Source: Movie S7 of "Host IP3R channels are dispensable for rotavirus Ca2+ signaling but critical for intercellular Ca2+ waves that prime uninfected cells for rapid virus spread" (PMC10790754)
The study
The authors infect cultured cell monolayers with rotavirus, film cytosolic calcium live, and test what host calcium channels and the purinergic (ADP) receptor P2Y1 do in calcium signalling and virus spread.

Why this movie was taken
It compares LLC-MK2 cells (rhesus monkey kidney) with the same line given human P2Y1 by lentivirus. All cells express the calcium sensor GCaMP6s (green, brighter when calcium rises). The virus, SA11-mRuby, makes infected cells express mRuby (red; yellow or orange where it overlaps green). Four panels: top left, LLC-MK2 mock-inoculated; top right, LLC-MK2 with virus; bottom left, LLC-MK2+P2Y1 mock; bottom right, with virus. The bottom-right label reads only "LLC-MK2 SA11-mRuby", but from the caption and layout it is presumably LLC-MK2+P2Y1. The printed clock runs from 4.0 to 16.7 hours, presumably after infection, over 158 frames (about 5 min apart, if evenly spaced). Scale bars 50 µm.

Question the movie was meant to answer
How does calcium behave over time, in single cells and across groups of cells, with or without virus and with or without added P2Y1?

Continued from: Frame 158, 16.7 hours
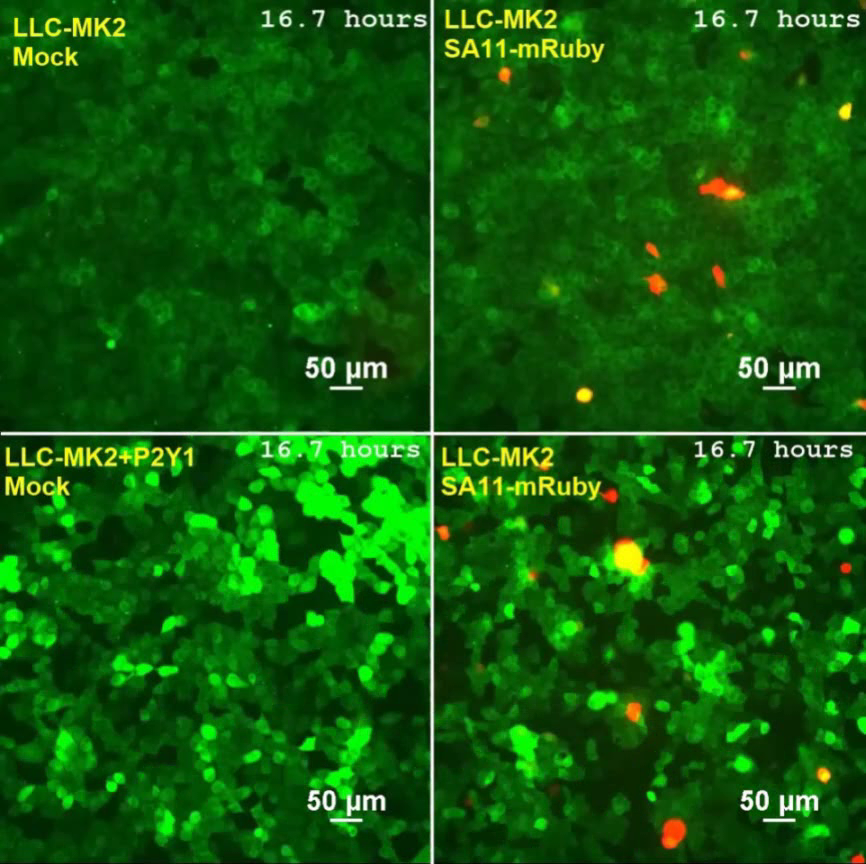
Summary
LLC-MK2 cells keep cytosolic calcium low and lack P2Y1 (PMC11740935). From other work, rotavirus NSP4 leaks ER calcium and triggers store-operated entry (PMC6658527), while ADP released by infected cells drives waves in neighbours through P2Y1 (PMC7891116). Parental mock cells stayed nearly quiet from 4.0 to 16.7 hours, apart from rare single-cell transients. In the inoculated parental layer, mRuby emerged from about 5.6 hours and infected cells pulsed individually while neighbours stayed dim. Several surged in calcium and then lost most of their mRuby (about 12.1, 13.0, 14.5, 16.3), probably by lysis or detachment.

With added P2Y1, cells flickered spontaneously even without virus. In the inoculated layer, groups flared repeatedly around infected cells from 4.5 hours, sometimes before mRuby was obvious, and most of the field fired at 13.9. Uninfected P2Y1 cells also fired en masse at 12.6, 13.8 and 16.7, but large dense flares were rarer: 5 patches above 10,000 µm², against 19 with virus. The largest rises usually cleared within about one sampling step; in the study's ADP test on the same line, the response peaks and mostly decays within about a minute. The receptor therefore appears to turn a single-cell disturbance into a group response.

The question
Largely answered at the level of behaviour. Uninfected parental cells stay quiet, infected parental cells signal alone, and P2Y1 cells respond in groups, so adding P2Y1 is sufficient for group signalling with or without virus. Infection makes it more frequent: the left-edge cell (8.9, 10.0, 10.2, 11.2, 11.4, 11.8, 12.7, 14.9, 15.6, 16.4), leftmost cell (4.5, 4.7, 5.2, 5.7, 7.4, 8.8), lowest pair (7.8, 8.4, 9.0, 9.3, 10.4, 11.0, 13.6, 15.4, 16.4) and upper pair (12.0, 15.9) pair with neighbour responses. These occurred about three times as often around infected cells as at an average place in the same layer. No single flare proves a viral source, because mock cells fire en masse and one mock site flared repeatedly (4.7 to 9.1). Sampling every 5 minutes misses short waves and hides initiation. One field per condition, without a P2Y1 blocker or ADP degradation, cannot prove the mechanism or show an effect on spread.

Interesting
1. Uninfected P2Y1 cells fire en masse, twice about an hour apart (12.6, 13.8), whereas mock MA104 cells in the study's first movie show no comparable group flares. Transduced receptor may make the layer unusually excitable to its own nucleotides. The firing is certain; the cause is a guess. Film every few seconds with apyrase, a P2Y1 antagonist or a signalling-dead receptor.

2. Infected cells do not always recruit neighbours: the upper pair is calcium-rich inside a responding group at 15.9 hours, but at 16.7 nearby cells stay modest. ADP release may need a threshold, or neighbours may be refractory. I am confident of the variability, not its cause. Pair fast calcium imaging with an extracellular ADP sensor and timed ADP puffs.

3. Neighbours began firing around one spot at 4.5 hours, before mRuby was visible there, and the left-edge cell did so at 8.9 with only faint mRuby. Early NSP4 activity before the reporter matures could explain this; I have moderate confidence, since chance flares also occur. An earlier viral marker and faster imaging would show how soon signalling begins.

4. Both the upper and lowest infected pairs look like large rounded bodies by 16.7 hours, whereas the lowest was two separate cells at 8.9. Swelling, piling up or fusion could explain this; I have low confidence in any one, since defocus also enlarges cells. Membrane and nuclear labels with confocal stacks, plus a death dye, would distinguish them.

